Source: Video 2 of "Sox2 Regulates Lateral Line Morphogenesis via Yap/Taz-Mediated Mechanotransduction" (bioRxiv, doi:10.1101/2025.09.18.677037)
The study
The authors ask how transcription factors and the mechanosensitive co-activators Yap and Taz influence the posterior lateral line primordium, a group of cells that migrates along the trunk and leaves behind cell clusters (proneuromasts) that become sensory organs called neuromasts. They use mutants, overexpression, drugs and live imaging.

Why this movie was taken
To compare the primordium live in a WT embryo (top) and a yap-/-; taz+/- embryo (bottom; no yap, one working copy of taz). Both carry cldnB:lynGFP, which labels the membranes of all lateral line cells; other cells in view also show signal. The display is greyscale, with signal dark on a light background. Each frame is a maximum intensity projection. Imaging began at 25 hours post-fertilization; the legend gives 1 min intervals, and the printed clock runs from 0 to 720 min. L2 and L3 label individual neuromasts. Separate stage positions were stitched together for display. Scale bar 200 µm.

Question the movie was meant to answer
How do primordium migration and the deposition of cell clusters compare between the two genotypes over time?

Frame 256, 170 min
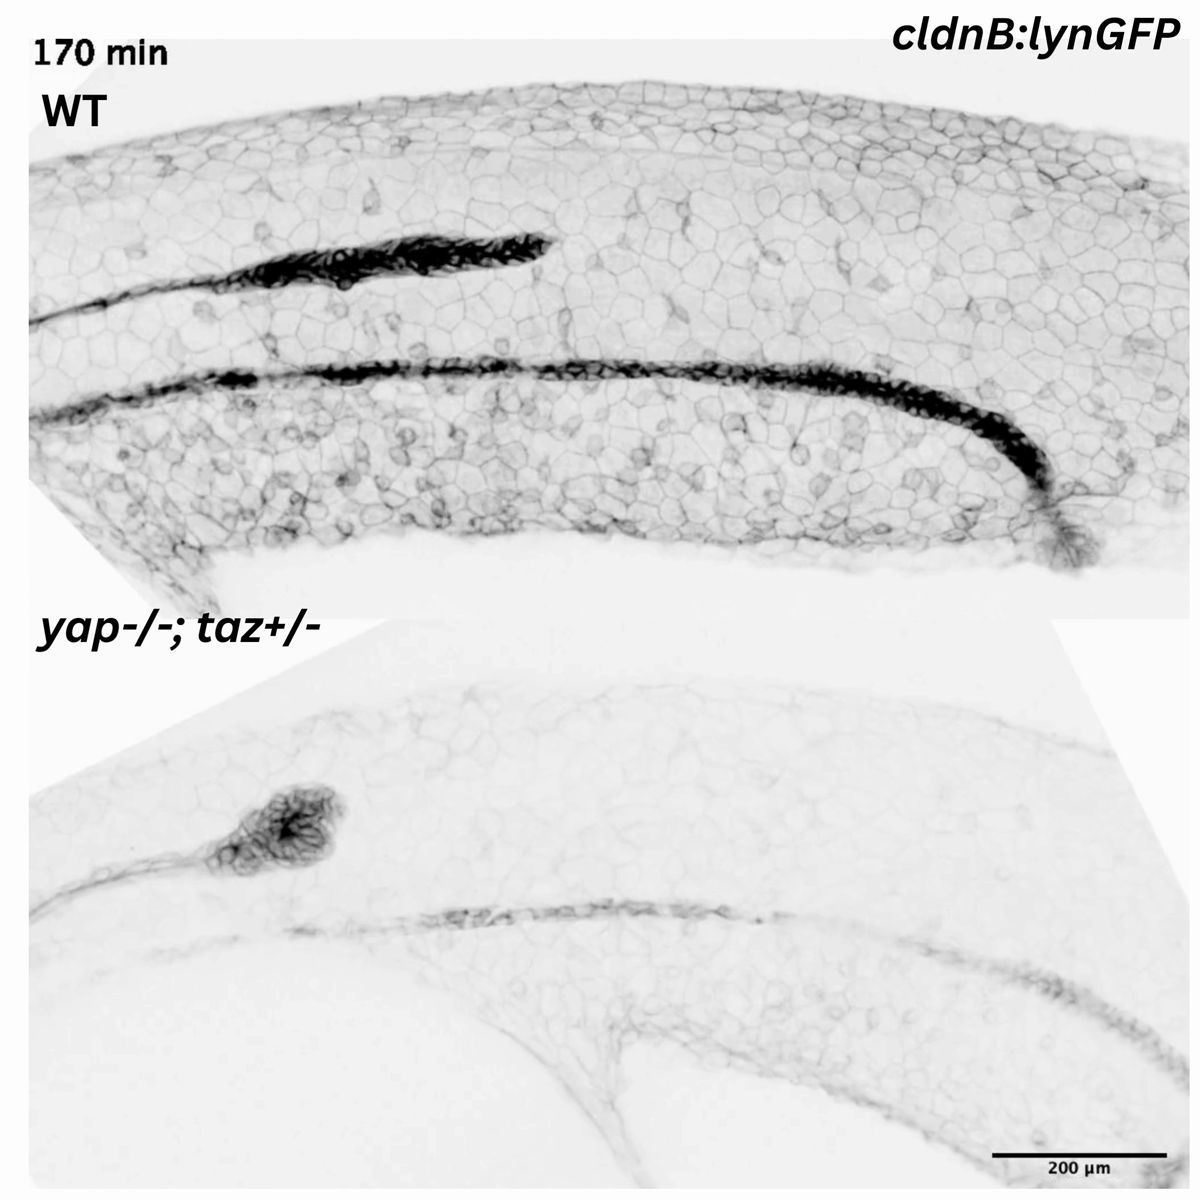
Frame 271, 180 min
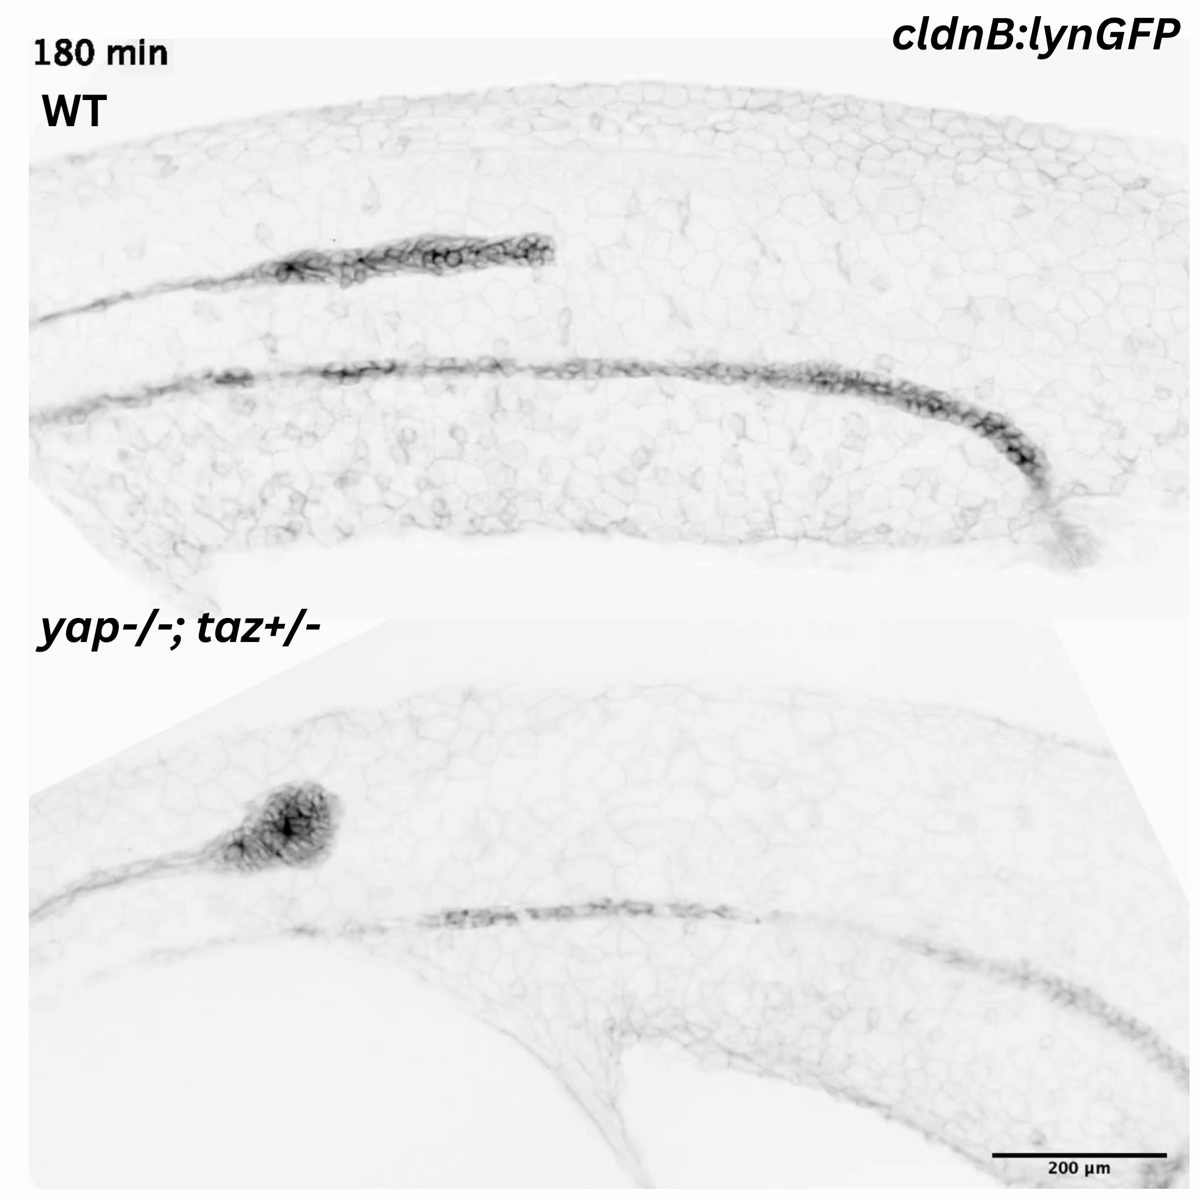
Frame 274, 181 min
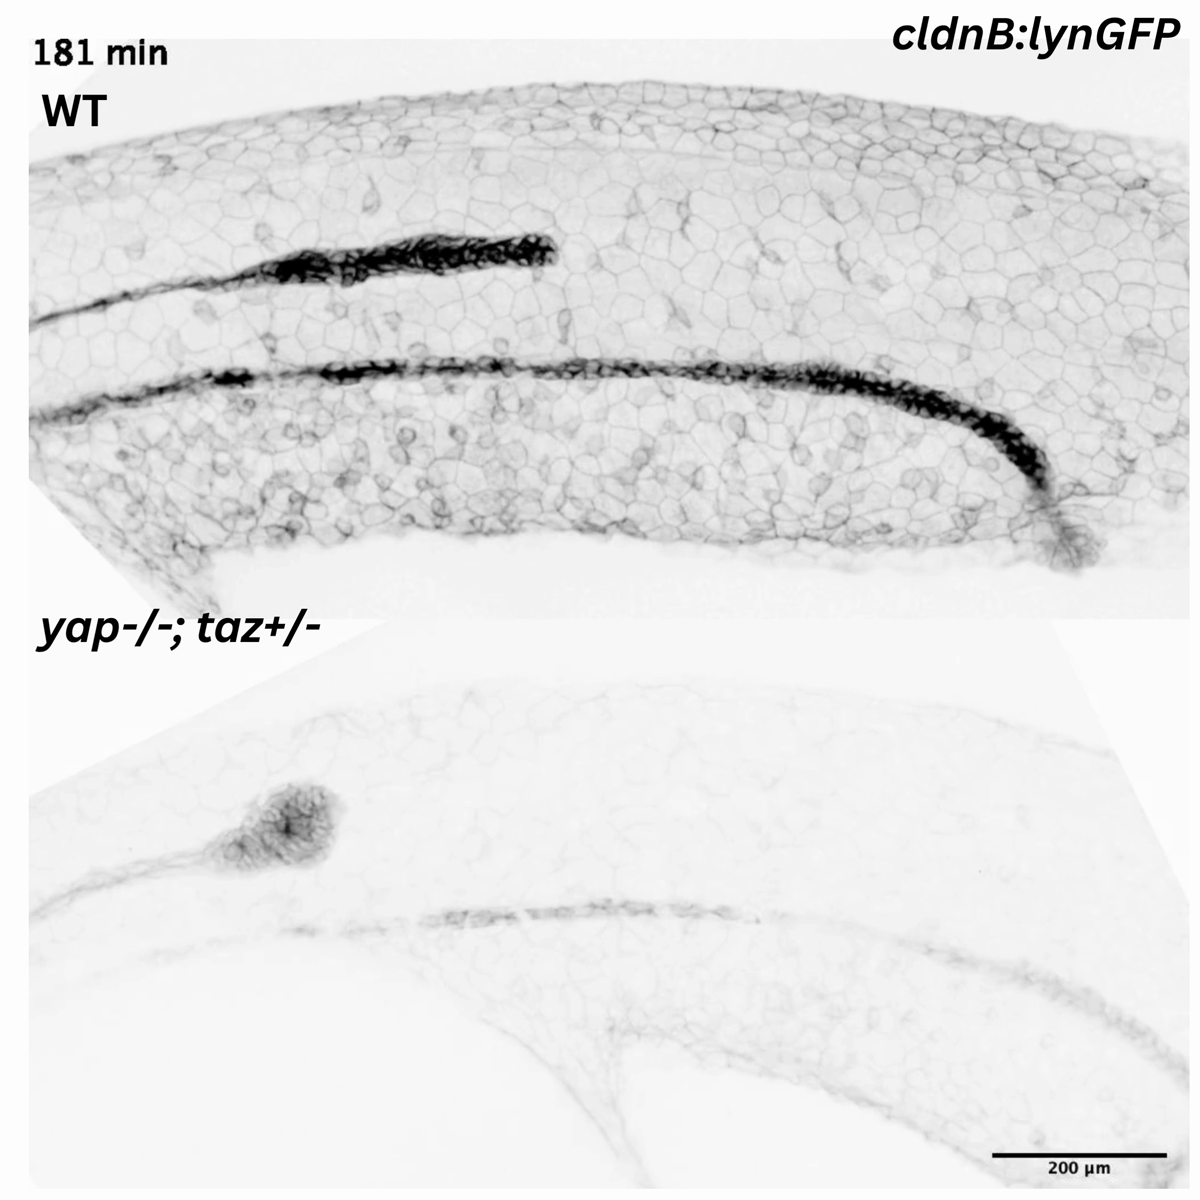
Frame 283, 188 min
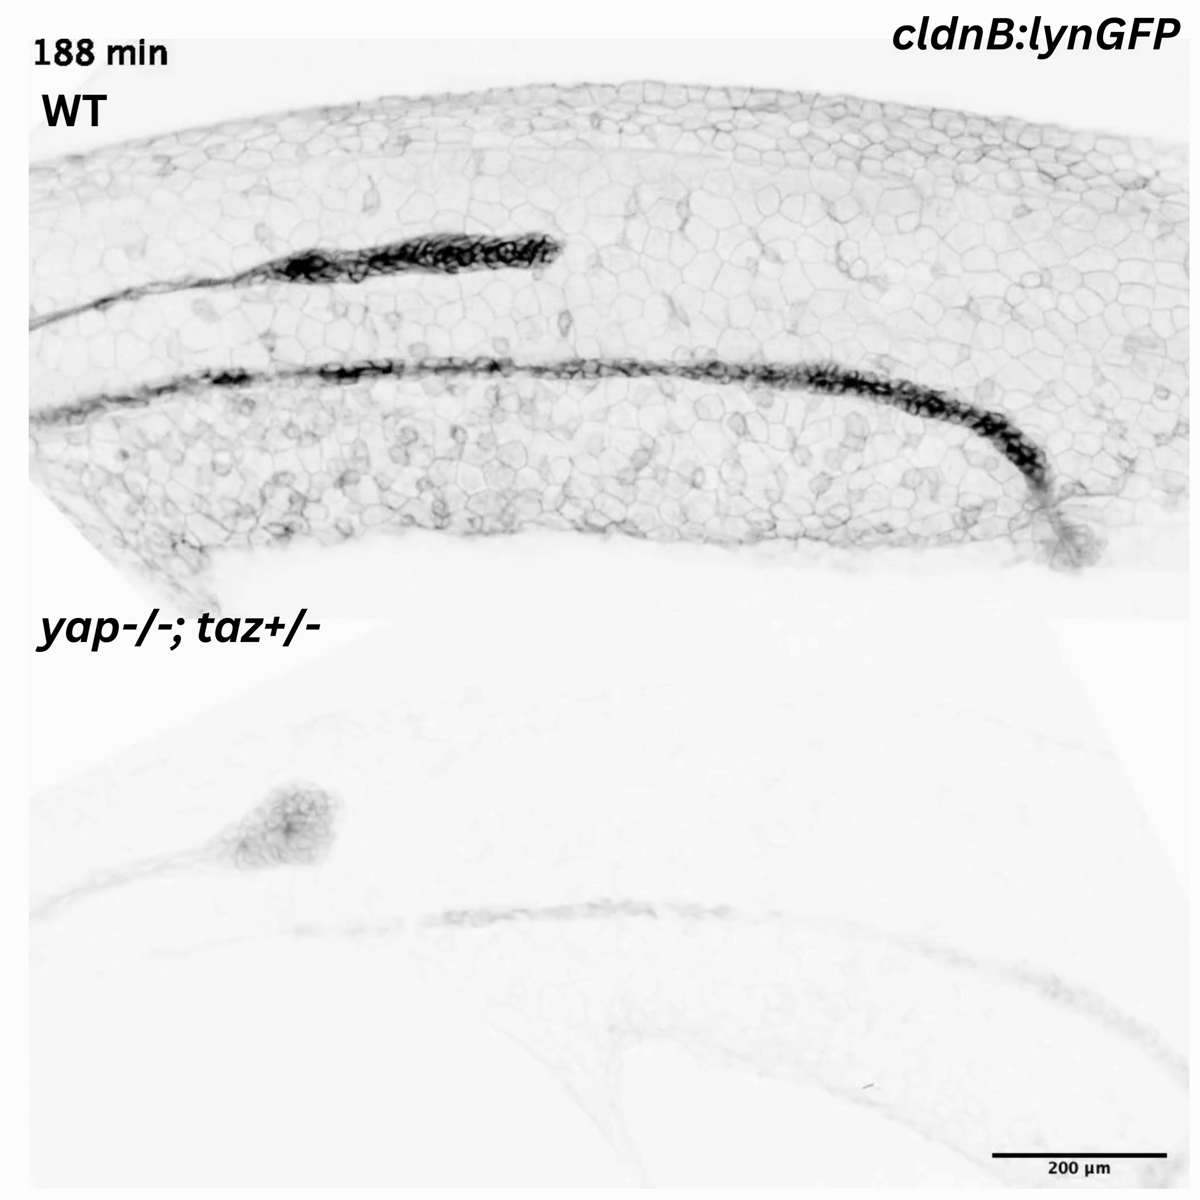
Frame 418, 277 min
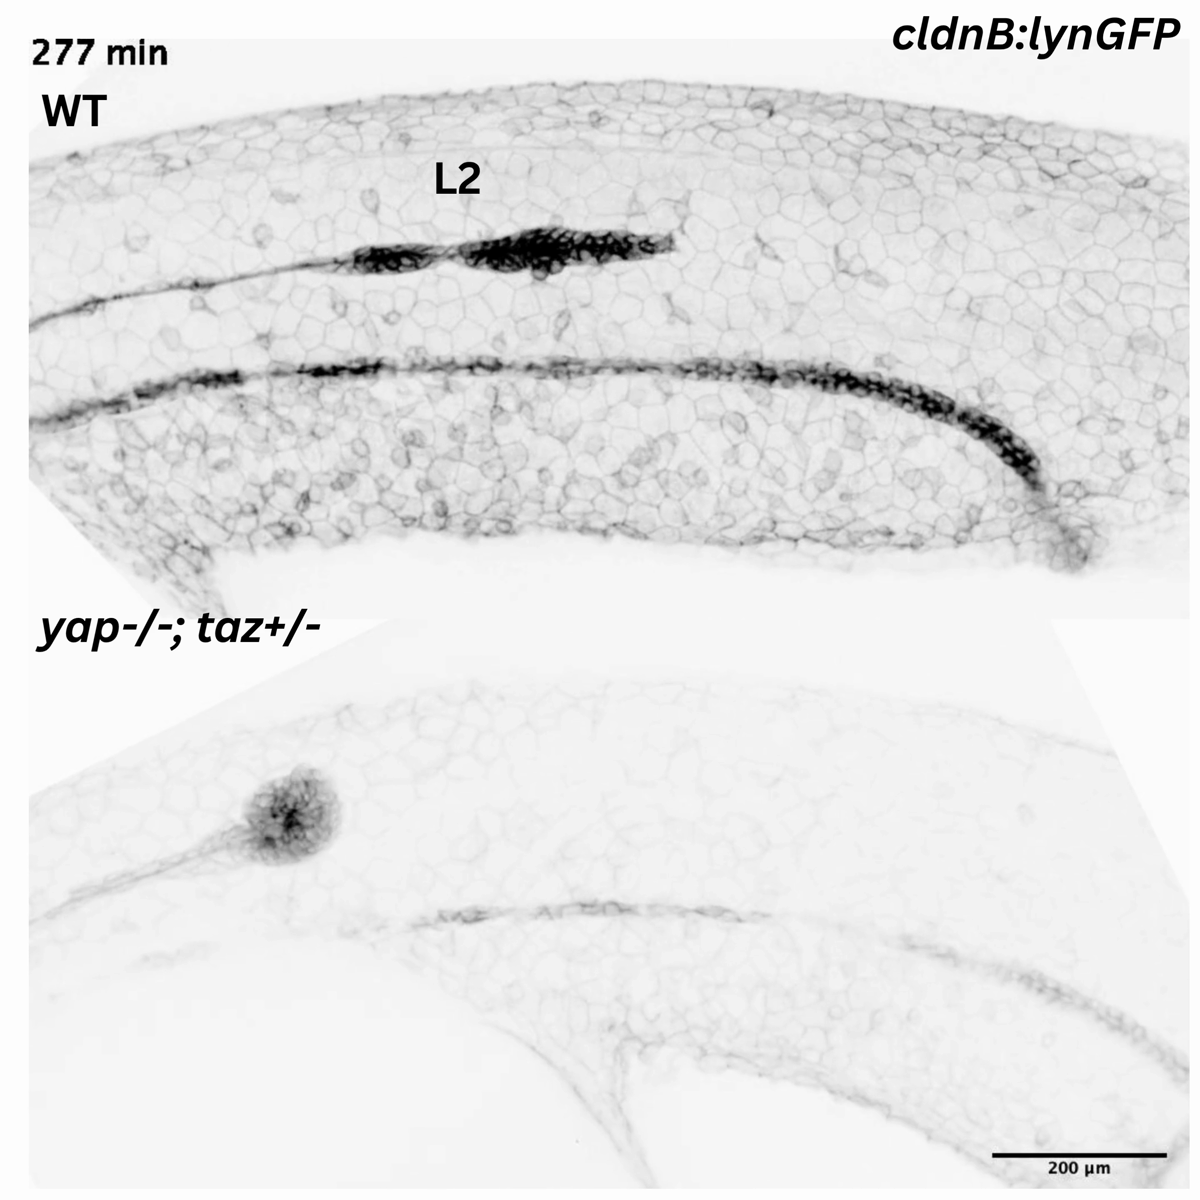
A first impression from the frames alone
Mutant leaders restart only after the rear has caught up and compacted the group, in three successive cycles. Frames: the front stops near 110 min, the rear presses in until the mass is round (about 288-308 min), and only then does a narrow tongue push out. It hesitates again at about 485-534 min, the waist fills, and a tip surges by 554 min. It holds at about 576-637 min, the two domains crowd, and a tip surges by 658 min. WT shows one clear similar sequence. Inference: compaction from behind may help repolarize the leaders, by mechanical push, relief of rearward tension, or bringing the ligand-clearing rear close enough to rebuild the gradient. Established: the rear helps generate the Cxcl12a gradient. The alternative is that leaders restart on their own schedule and the rear always catches up in the meantime.

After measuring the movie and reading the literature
Mutant cell group stops, bunches up, restarts
In one fish embryo lacking yap and one taz copy, the migrating lateral line group halted three times while its rear moved up and shortened it, but the timing gives no sign that bunching up is what made the front restart.

The decisive test, removing the rear during a stop in many embryos, cannot be run on this movie, and the mutant evidence is three stops in one embryo.

The lateral line primordium normally glides along the trunk, shedding clusters from its rear. In the yap-/-;taz+/- embryo of Video 2 the front stops three times, at about 111-320, 480-525 and 565-640 min, and between stops surges at up to about 200 µm/h. It spends 39% of the movie below 25 µm/h, against 7% for the WT above it and 0-1% for the two embryos of Video 1. Nearby skin is nearly still during most of the first stop, so this is not drift.

The first reader saw the shape changes correctly: in 3 of 3 stops the rear continues and the group shortens, 216 to about 110 µm, 288 to 213 µm, and 231 to 186 µm. In the first, aspect ratio falls to 1.28 and two rosette centres approach until one is usually detected. The front is blunt in each stop and narrow at each restart, but width changes with or just after speed, so it predicts nothing. One WT slowdown shortens mildly, mixed with L2 separating.

The causal reading is not supported. Length is front minus rear, so a stopped front and advancing rear must be shortest near restart. Restart occurs at three different lengths, about 115-132, 214 and 186 µm, with the rear retreating slightly, moving fast, or moving slowly. Stop 1 restarts two hours after most compaction; in stop 2 a tip shows before shortening ends; stop 3 fits the idea. That is 2 of 3 against a prompt trigger. Correlations show no sign of the rear leading, but are weak. A slow or permissive role remains possible.

More likely, leaders stop for their own reasons and the rear compresses passively. Why they stop is untested: a poorly maintained leading zone or local loss of the path would both fit.

The preprint says only 'disrupted primordium migration' for Video 2. Fixed 30 hpf mutants look rounded (Fig 4) and the cxcl12a stripe is present. Elsewhere, slowing leaders gives concertina-like compression, rosette fusion and later resumption (PMC13405218); catch-up-then-resume appears in a simulation (PMC5393887); rounder yap1 primordia are known. What is left as new is this repeated cycle in one Yap/Taz-deficient embryo, and the caution that a 30 hpf snapshot may catch a stop.

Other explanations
1. Compaction triggers or permits restart (push, tension relief, rebuilt gradient): about 15%. For: order in 3 of 3; stop 3 timing fits; in a published model a stalled front resumes when the rear merges, and removing too much of the rear leaves no net movement (PMC5393887). Against: stops 1 and 2 as above; no shared length; in the same paper a fragment without its rear keeps going in the model, and is reported to stall temporarily and restart in experiment.

The remaining two are possible reasons why leaders stop. They are sub-cases of the preferred explanation, not additional to it, and neither was tested.

2. Leading zone becomes a rosette-like cluster and a new tip must be remade: about 40%. For: blunt front in 3 of 3 stops, narrow tip at 3 of 3 restarts. Against: tip width changes with or ~7 min after speed, not before; bluntness may simply be compression; no fate marker.

3. Off-path or patchy guidance: about 25%. For: before stop 1 the front tilts dorsally with a ventral strand; 16% of yap1 mutants show 'diving' primordia (PMC13110368). Against: dorsal tilt noted in 1 of 3 stops only; cxcl12a stripe present at 30 hpf (Supp Fig 7), though small gaps or protein gradients would be missed.

4. Drift, mounting or display artefact: <3% for the plateaus. Poor embryo health, delay or light exposure as cause of stopping cannot be excluded (n=1).

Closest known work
NEAREST, opened by keyword: PMC13405218 (Development 2026). Same: leaders slowed while trailing cells move gives 'concertina-like compression', a rounder primordium and rosette fusion (10/10 with hsp:cxcl12a; 2/8 with cxcl12a morpholino, which intermittently slows or stalls migration); resumption after 7-8 h in the former; rosettes sometimes split on resumption; similar fusion or splitting in some controls with periodic slowing and speeding. Differs: chemokine manipulation, not Yap/Taz loss; compaction is the result of leader slowing, not the restart trigger, in the passages read. Its preprint PMC12190344: search abstract only.

PMC5393887 (opened by keyword). Same: simulated middle removal stalls motion until the rear catches up, then migration resumes; nearly the first reader's idea. Differs: a model with an ablated gap.

PMC4596637 and PMC13110368 (opened by keyword). Same: yap1 mutant primordia smaller and rounder, about 19-20% fewer cells. Differs: no stop-go cycle found in the passages read.

PMC11459259: search abstract only. Lau 2020, Wong 2020, Dalle Nogare 2014: cited there, not opened.

LEFT AS NEW: only that three stop-compress-restart cycles occur in one yap-/-;taz+/- embryo without chemokine manipulation.

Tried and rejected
- First kymograph bands missed the primordium; redrawn in a check.
- First mutant tracker jumped to deposited L2 after ~390 min; replaced in a check, and shape numbers for the mutant come from checks.
- First drift script failed; rerun in a check. Late drift values in patches the primordium enters are invalid and ignored.
- A check 'behind tip' distances are mislabelled; only separations are used.
- Common length threshold for restart: not found (3 of 3 differ). Rear speed leading front speed: not found. Tip width as an early predictor: not found; this also counts against rival 2.
- WT stops 2 and 3 were not checked for shortening.
- Searches for a prior Yap/Taz stop-go report found none; limited, open-access only.

